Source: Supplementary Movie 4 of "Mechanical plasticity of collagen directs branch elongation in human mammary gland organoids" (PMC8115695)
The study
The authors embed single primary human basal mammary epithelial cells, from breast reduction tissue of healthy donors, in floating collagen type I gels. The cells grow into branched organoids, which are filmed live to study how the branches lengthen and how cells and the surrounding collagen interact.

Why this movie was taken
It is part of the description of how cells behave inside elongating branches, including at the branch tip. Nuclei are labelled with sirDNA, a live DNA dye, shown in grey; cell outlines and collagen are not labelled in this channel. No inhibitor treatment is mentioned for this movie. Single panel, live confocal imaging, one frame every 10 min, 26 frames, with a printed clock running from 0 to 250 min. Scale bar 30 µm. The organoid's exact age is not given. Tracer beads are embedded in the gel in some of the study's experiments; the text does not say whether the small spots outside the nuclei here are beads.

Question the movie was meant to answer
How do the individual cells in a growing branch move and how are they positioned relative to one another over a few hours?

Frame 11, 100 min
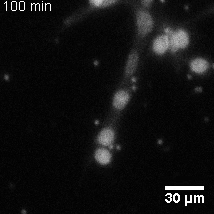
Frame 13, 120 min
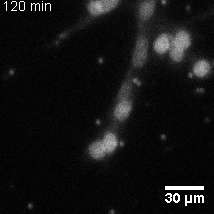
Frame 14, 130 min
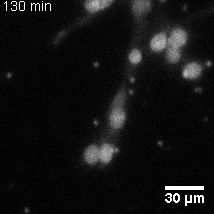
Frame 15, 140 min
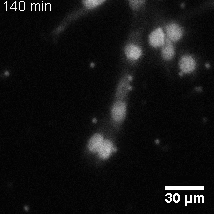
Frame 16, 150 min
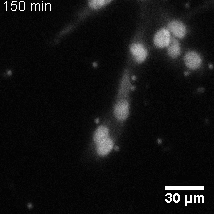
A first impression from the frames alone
Tip and follower cells swap order by rolling around each other in one sense through about half a turn. The line joining the two nuclei turns in one sense from 100 min and has reversed order by 150 min, while the nuclei stay close. The former tip then crosses to the other side of the axis by 200 min, in the same sense, before falling back into the stalk. The exchange begins as incoming stalk cells crowd the tip (110-130 min). Inference: this looks like a coupled pair pivoting under compression, not one cell crawling past a passive neighbour. Nuclei look alike and touch, so identity rests on continuity.

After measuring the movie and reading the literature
Tip cell and follower trade places once
In one human breast organoid branch the front cell stalls, the cell behind comes alongside, and the front cell ends up behind it: the leader swap the authors made this movie to show, and nuclei alone cannot tell whether the two cells rolled as a coupled pair or simply passed.

What cannot be tested comes first. Whether the two front cells roll as a coupled pair, and whether compression drives it, needs cell outlines, adhesion tests or faster 3D imaging. This movie has one exchange, in one of two tips followed, with nuclei only.

The exchange is real. I fitted the front three nuclei in frames 1-23. From 100 to 200 min the line joining follower and first leader turns 188 deg in one sense, most of it between 110 and 150 min, with a pause at 160-180 min. The nuclei stay 9.4-14.8 µm apart. Keeping identities always needs less movement than exchanging them, by about 1.7-fold at the narrowest. One detail fails: the former tip crosses the branch axis early, at 100-110 min, and remains on that side.

A single turning sense says little about mechanism, because any two nuclei that pass side by side must turn their joining line by about half a turn. How motion is shared is more informative, but inconclusive. Overall the former leader moves 31 µm inward and the follower 2 µm. First the leader stalls while follower and third nucleus advance 10 and 14 µm; then the leader slips back. Yet in windows ending at the crossing, or measured against the third nucleus, the shares come near one half, as a balanced pivot would give. I therefore withdraw an earlier rejection of the pivot.

Crowding is also undecided. At 20-50 min the third nucleus was closer to the follower than during the exchange, and no swap followed, so that spacing is not sufficient. But signal from stalk cells behind it was low then and rose at 90-120 min, just before and during the swap. The first reader's timing is right; with one event, cause is untested.

Four other movies gave no clear repeat; only Movie 1 is partly testable, and crowded. The other tip in this movie kept its leader.

The authors made this movie to show tip-cell exchange. Fig. 2b appears to show this event, mirrored, including the side-by-side stage. Text and Fig. S2 report that most exchanges begin with a stopping leader and outward-moving followers, as here. In endothelial branches, U-turning tip cells are passed by followers, attraction between passing cells is inferred, and branches need a supply of incoming cells.

Seen: one stall, passing and retreat. Inferred: ordinary overtaking. Untested: coupling and compression. New: an angle and a motion-sharing measurement for one published event.

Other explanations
1. Coupled pair pivoting under compression: about 20%, as a mechanism within the exchange. For: near-equal sharing of motion at the crossing and rising stalk signal at 90-120 min; close contact. Against: unequal motion over the full interval; B-C shrinks only from 31.9 to 27.5 µm at 100-120 min. At 20-50 min B-C was tighter (22.7-24.3 µm) and A-B fell to 12.7 µm with no swap, so proximity of these three nuclei is not sufficient. But the extra stalk signal was low then, so arrival of stalk cells as a trigger is not refuted; n = 1.
2. Passing without special coupling, leader making a U-turn: about 70%. For: stall then retreat; precedent in the source and in endothelium. Against: the near-equal windows above.
3. Bounce with identity swap: about 5%. Against: label cost in every step. For: fitted brightness shifts from A to B at 100-120 min (155/135 to 124/150), though identity is clear in those frames.
4. Projection of a 3D rearrangement or drift as full explanation: about 5%; depth is unmeasured.

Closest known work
Nearest: the source, PMC8115695 (opened, passages): same event and stall-then-overtake sequence. Left as new: only the turning angle and motion-sharing of one event.
PMC6594931 (opened, passages): endothelial branches; U-turn cells near the tip move back while followers take over, attraction inferred between a U-turn cell and a cell moving forward past it, and a need for immigrating cells. Nearly the same mechanism idea, including coupling and stalk supply; other cell type, no pair angle in the passages read.
PMC4654812 (opened, passages): models in which overtaking arises from stochastic forward and backward motion.
PMC10903482 (opened, passages): human mammary organoids, back-and-forth migration, largely uncoupled tip cells, rotation in alveoli.
PMC4961802 (not opened; abstract opening): glycolysis, filopodia and adhesion in endothelial rearrangement.

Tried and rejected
My first reading, that unequal motion rules out a pivot, is withdrawn: it depends on the window. My claim that crowding was excluded is narrowed to spacing of the three front nuclei, because stalk signal does rise before the swap. Identity from brightness: rejected. Absolute handedness: unusable, Fig. 2b appears mirrored. Second exchange A/C after 210 min: unresolved. Clear repeat in Movie 1: none.

